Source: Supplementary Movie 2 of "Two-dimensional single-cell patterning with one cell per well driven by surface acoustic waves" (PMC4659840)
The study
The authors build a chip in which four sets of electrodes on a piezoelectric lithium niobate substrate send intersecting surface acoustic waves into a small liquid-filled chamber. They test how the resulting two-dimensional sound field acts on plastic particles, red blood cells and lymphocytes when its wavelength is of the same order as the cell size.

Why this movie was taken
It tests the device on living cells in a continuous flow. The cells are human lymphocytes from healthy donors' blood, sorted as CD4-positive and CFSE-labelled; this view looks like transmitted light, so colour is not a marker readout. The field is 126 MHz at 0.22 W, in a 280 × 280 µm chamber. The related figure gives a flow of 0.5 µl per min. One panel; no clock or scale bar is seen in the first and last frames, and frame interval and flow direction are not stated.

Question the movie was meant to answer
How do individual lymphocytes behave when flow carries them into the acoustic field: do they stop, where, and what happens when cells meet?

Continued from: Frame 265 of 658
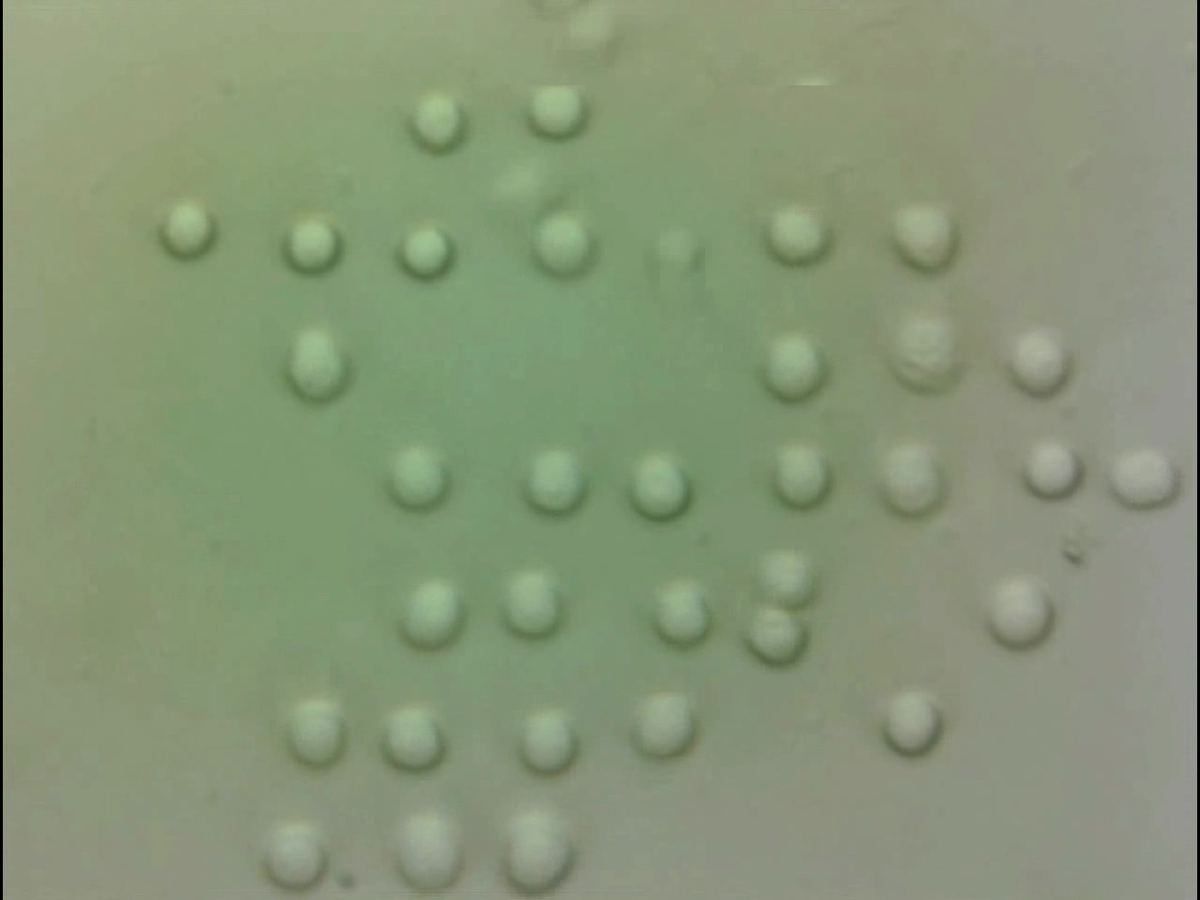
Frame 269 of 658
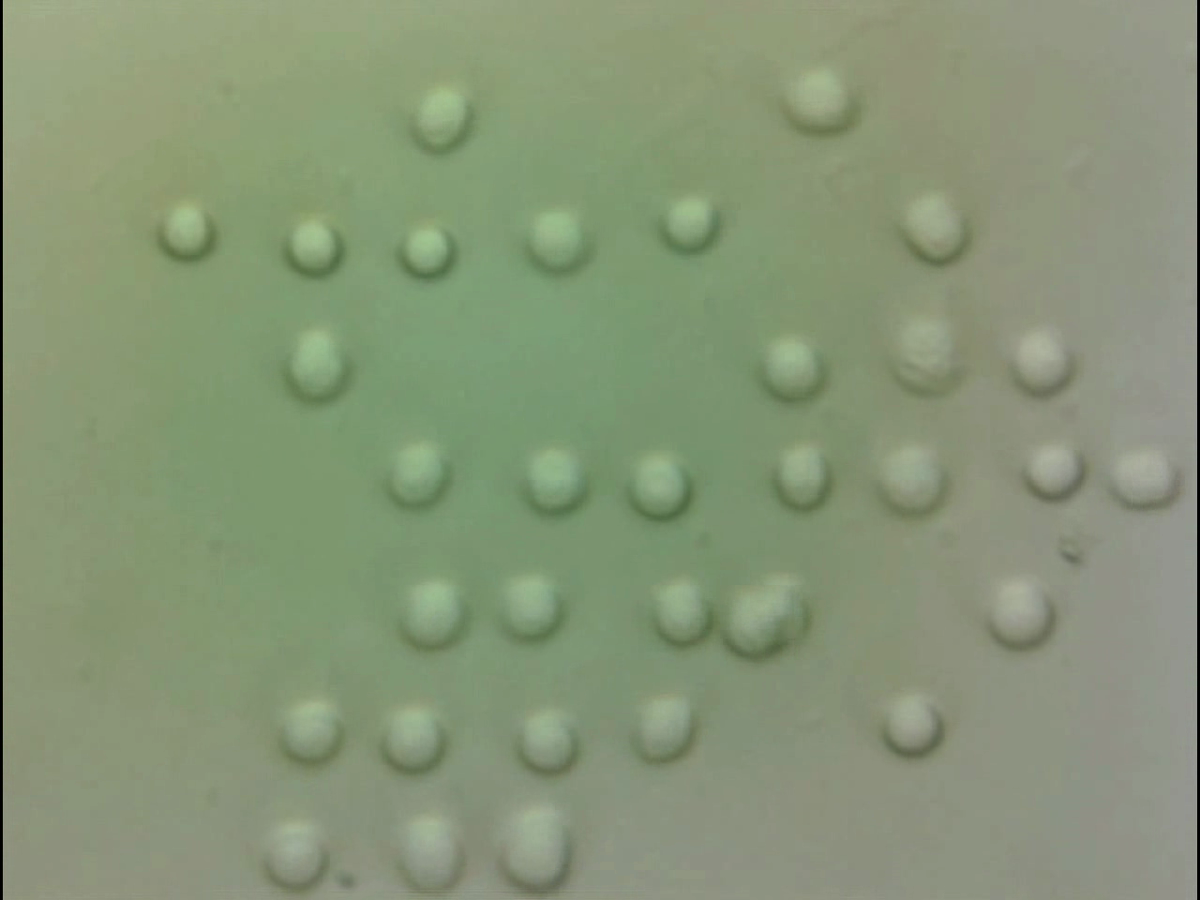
The traps are still passing T cells one step onward, and the previous note's faint "leaving" cell probably did not escape. A sharp, round cell now sits close to the faint cell's position, so it was more likely a cell in transit recaptured by the next force minimum. A lone cell in the same row also vanishes, and one appears a lattice step beyond, near the edge of the view. That is probably the same cell hopping. Both changes are complete within two frames, after which the cells hold, so the brief movement again ends in a trap.

One of the topmost cells has gone without an obvious replacement, probably swept out of view by drag; the total falls from about 34 to 33.

The touching pair swings from upright to oblique without leaving its trap, and the two cells now overlap. Their overlap suggests they sit at different heights, and makes them look like one large, textured body. Nearly all other residents hold.

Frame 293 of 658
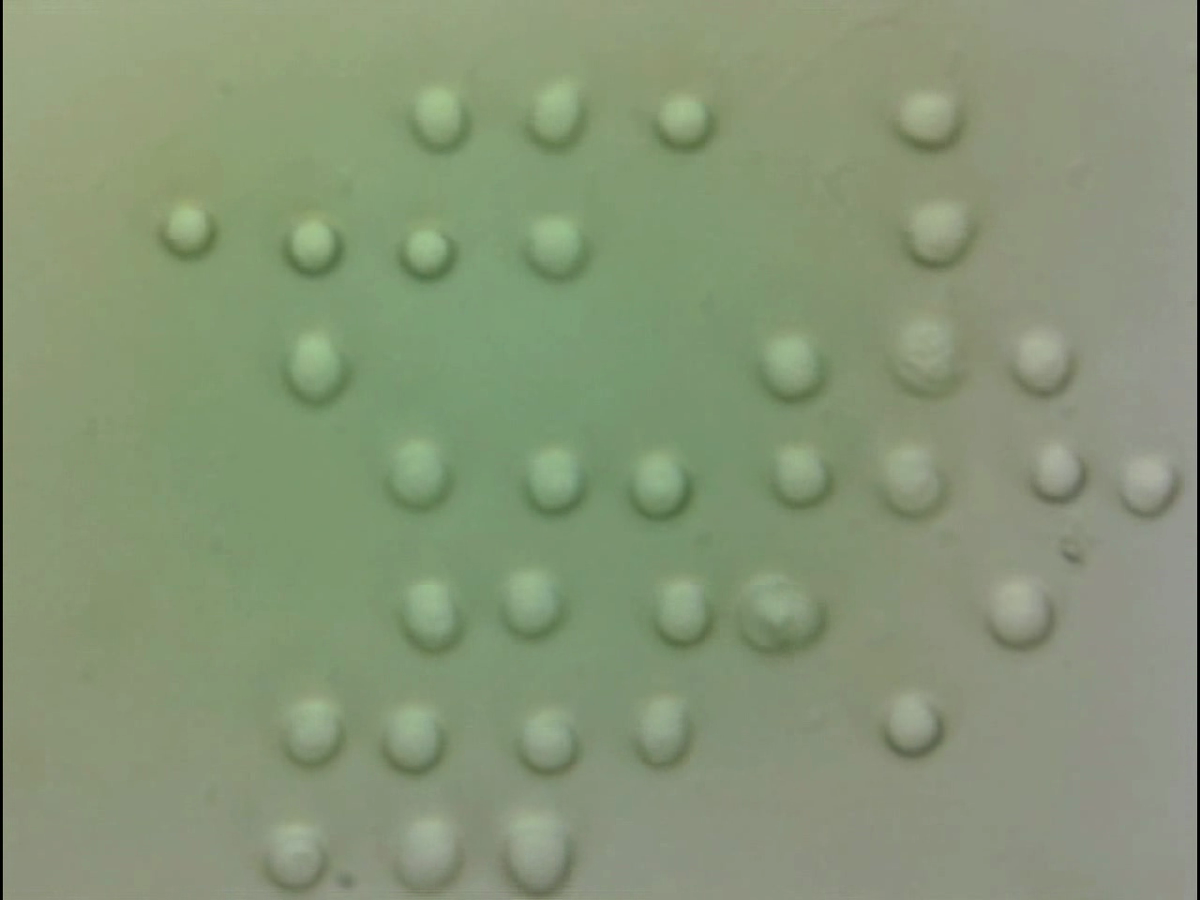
The lattice catches a new T cell after passing it stepwise from trap to trap, and the steps can again be followed. A blurred newcomer enters from the sparse edge, lies beside the end of the middle row without displacing the cells there, moves to the empty site above, presses on the small resident of the isolated group, and then on the topmost resident. Next, two cells sit one trap apart in the topmost row. The small resident recentres; at the topmost site either the newcomer moved on, or it took the trap and pushed its occupant to the next. The pauses suggest that each force minimum slows the cell, but drag wins until a site holds it.

The path runs diagonally, supporting the sideways flow component. Two lone cells each shift about one step, one purely sideways along the topmost row and the other straight up into it, so the lattice probably channels diagonal drag along its axes. The second hop follows the newcomer's arrival nearby, and flow or sound disturbance may have triggered it. The total rises to 34.

The overlapping pair keeps turning within its trap and ends nearly stacked, resembling one large, textured cell. The similar textured cell two rows above may also be a stacked pair.

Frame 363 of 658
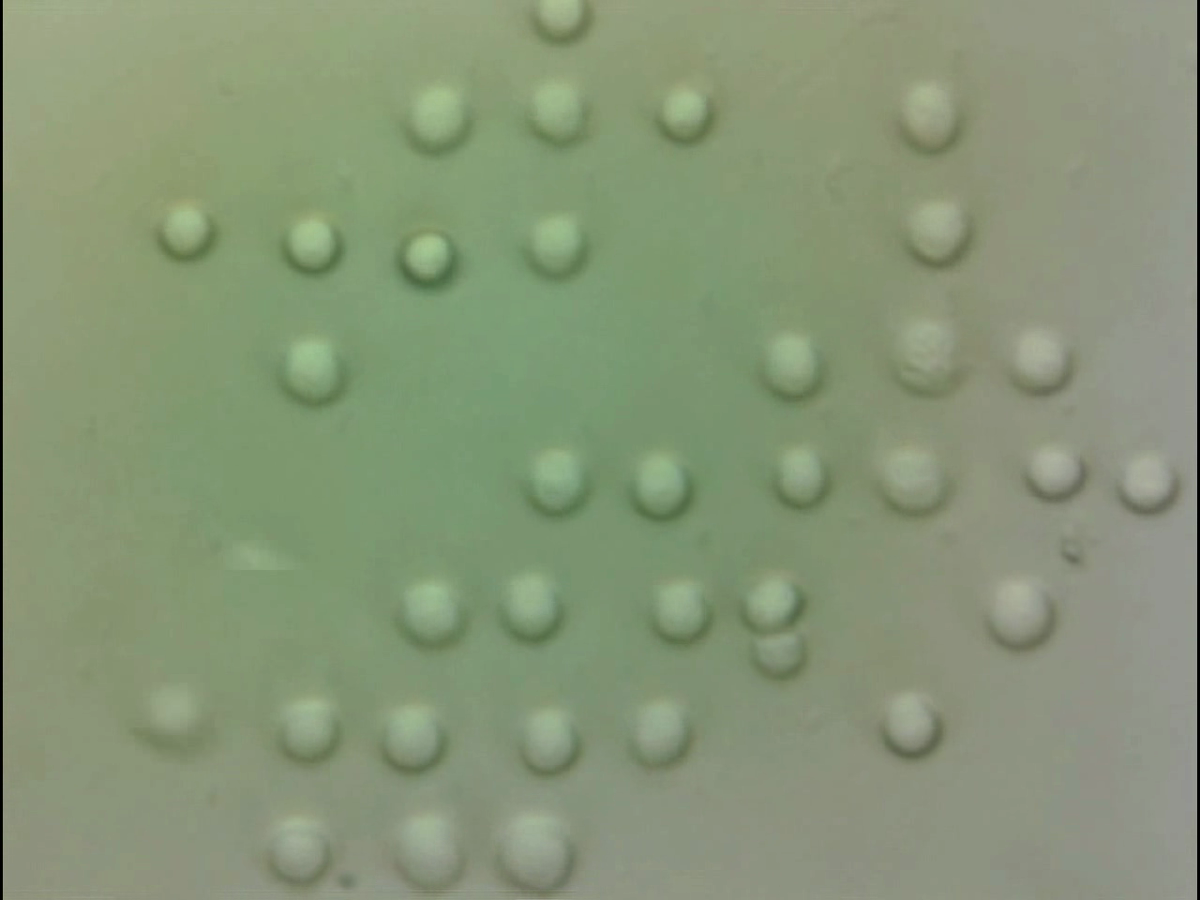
The lattice passes another T cell toward the topmost cells, and the residents themselves appear to change places. A blurred newcomer comes in beside the end cell of the middle row, and a cell takes the empty site one row above. The row-end cell then looks smaller and sharper, like the newcomer, so it was probably replaced and the resident pushed onward. After a pause the upper cell presses on the small resident of the isolated group. Next a touching pair sits at the topmost site, the row-end cell has gone, and another cell overlaps the small resident. The burst ends with one cell lodged beyond the top row, at the edge of the view.

The small resident now has a darker rim and the top-row cell looks larger, which fits substitution along this relay, or a change in height. One fewer cell is seen than arrived, so one may have left the view or lie over the dark-rimmed one.

The stacked pair slides apart early into a bright round cell and a paler one touching it. They then hold this arrangement, so a shared trap can be stable for longer than the first pairs suggested.

Most others hold. Finally, another blurred cell reaches the sparse edge beside the second-lowest row, with a faint streak above it that may be a cell moving fast.

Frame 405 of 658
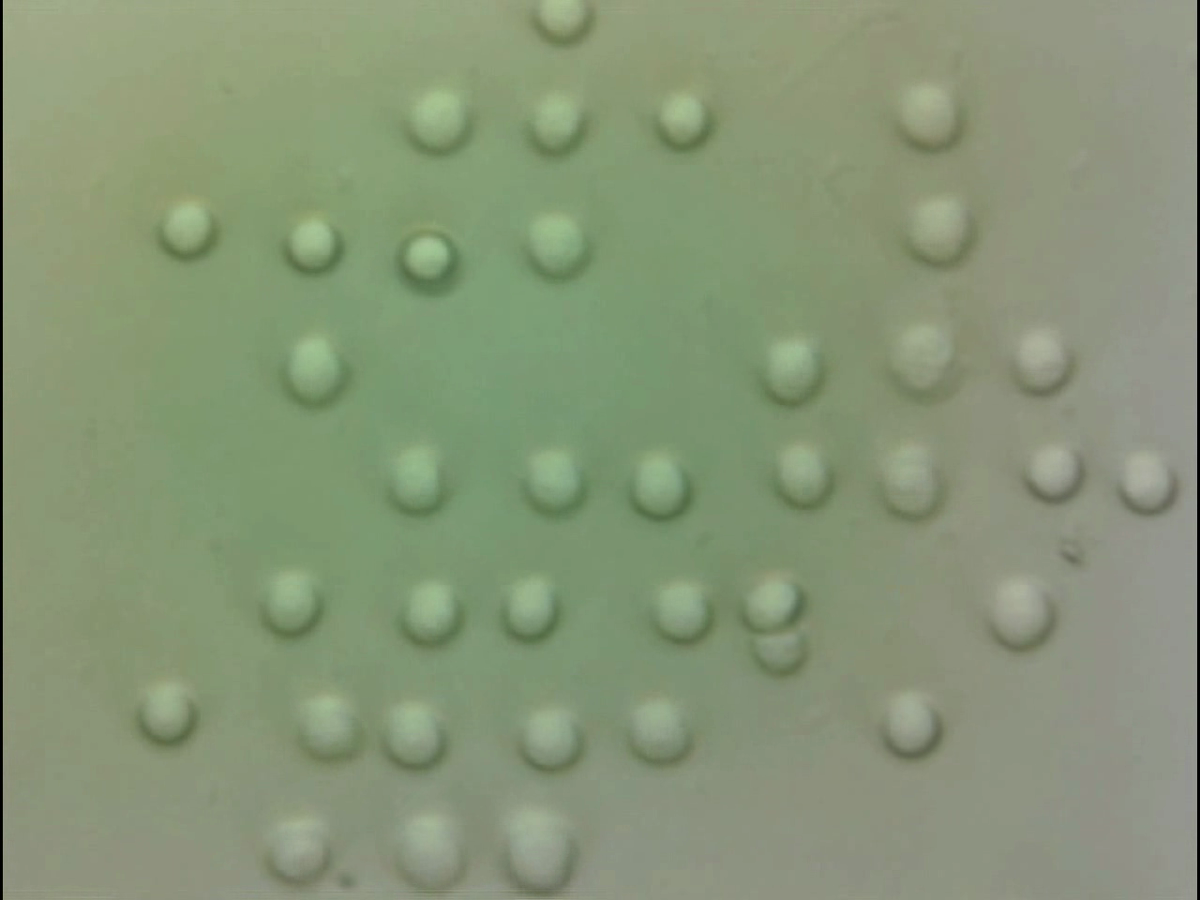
The lattice is now filling along its upstream corner, where three T cells come to lie on one diagonal, each a lattice step from the next. The first occupies the empty end of the middle row soon after the blurred cell and streak vanish, so it was probably one of them, decelerated by a force minimum. It stays trapped but turns from oblique to upright, showing again that the trap limits position more than orientation.

After a long quiet spell, two more arrive almost together near the end. One sits sharp and round where the blurred cell had been, so that site can hold a cell at least briefly. The other takes the end of the row above. The resident between them shifts about a third of a diameter toward its neighbour and looks softer, so it was nudged or replaced, with the former resident hopping up a row.

The diagonal supports the sideways flow component. The total rises from about 35 to 37, and the touching pair persists, strengthening the case that shared traps can be stable.

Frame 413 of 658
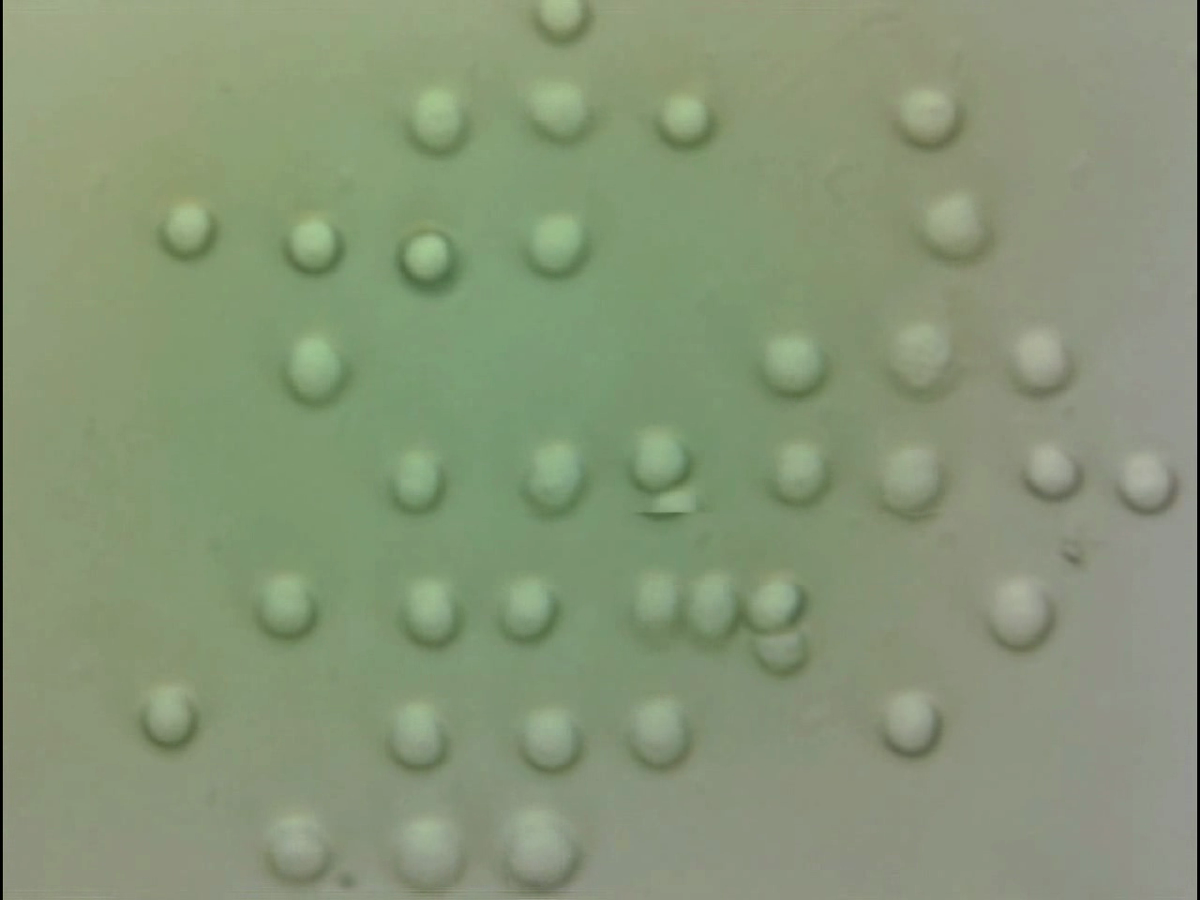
The flow is now pushing a T cell through occupied traps, and residents yield without being cleared away. The softened resident near the upstream corner leaves its trap, and a blurred cell, most likely the same one, appears farther along its row beside the third resident. It next wedges between two residents in one column, touching both. The upper of those residents is then replaced by two soft, side-by-side cells straddling its site, while the cell one row higher is pushed upward by just under half its diameter by something beneath it. Probably one cell moved on along the column, dislodging neighbours against the traps' restoring force. The object beneath is cut off sharply, so the recording may mix two moments and show a moving cell twice; I would not count an extra arrival.

No other cell enters, so this burst reads as one lone resident escaping and being passed on, although replacement at each contact cannot be excluded. Middle-row cells change outline throughout, as irregular cells turning in their traps would. A lone cell in the downstream upper corner has shifted off its usual position. The nearby touching pair does not split despite this crowding, and most other cells hold, so the disturbance stays local.

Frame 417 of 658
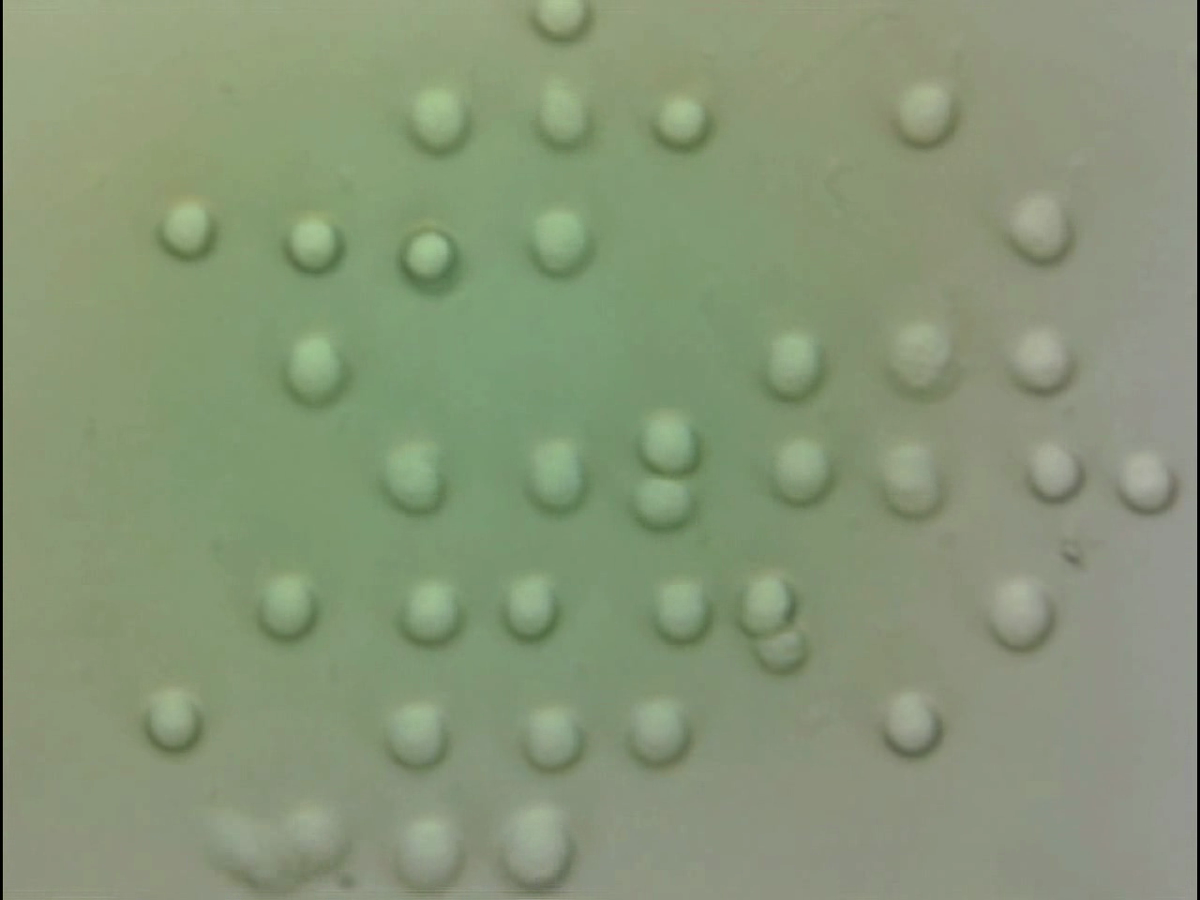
The crowded column is resolving into a shared trap. The object cut off beneath the displaced T cell is now a complete cell pressed against it, and within a few frames the two straddle their site in a stable-looking column. In the row below, the two soft side-by-side cells become one round cell sitting between their positions. This supports the reading that one moving cell was recorded twice: drag carried it up one lattice step, and the cell left behind recentred under the restoring force.

On the opposite, downstream side, the lone T cell that had begun to lean out of its trap hops one full lattice step sideways and stops in line above a neighbour. It was a long-term resident and nothing is seen to touch it, so a single held cell can also escape, and the next force minimum catches it. The wrinkled cell diagonally below its old site stays put without a clear change.

Late on, a blurred newcomer arrives beside the end resident of the lowest row and nudges it slightly; whether it stays is unclear. Most others hold.

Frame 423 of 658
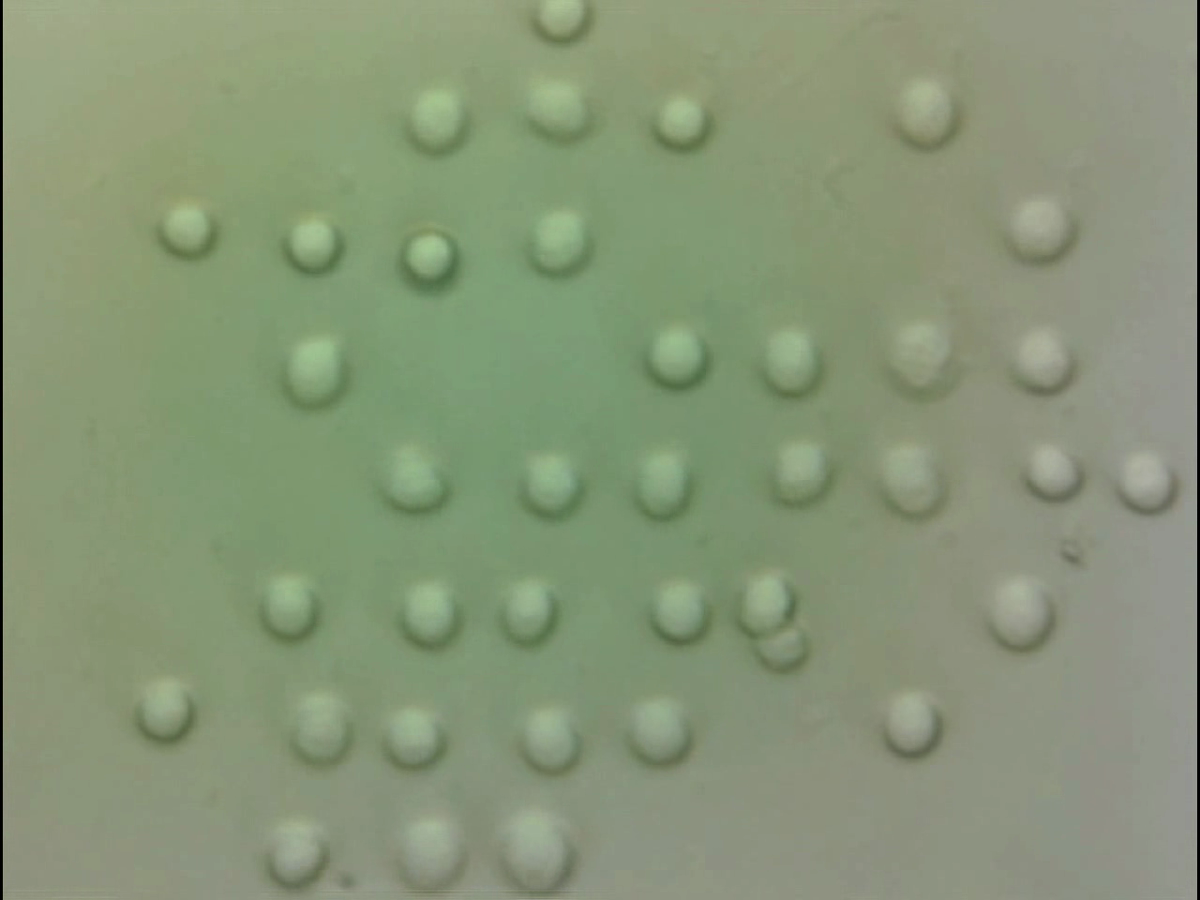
The shared trap in the middle row sheds one of its two T cells, so my description of that column as stable-looking was premature. One cell appears at the empty site directly above and another sits alone at the trap centre, as expected if the outer cell, held off the force minimum, was carried up by drag and recaptured one step on while its partner recentred.

The lowest row probably does the same: the blurred newcomer is gone, its nudged neighbour's site holds one sharp, round cell, and a textured cell occupies the formerly empty site above. Either the newcomer moved on or it replaced the resident and sent that cell upward.

Both moves are complete within two frames, then the cells hold. The total stays near 38, favouring handoff between traps over loss. The oblique touching pair nearby persists, so traps evidently differ in how securely they keep a second cell. Most others only rock or shift slightly, and one topmost cell turns from upright to sideways without leaving its site.

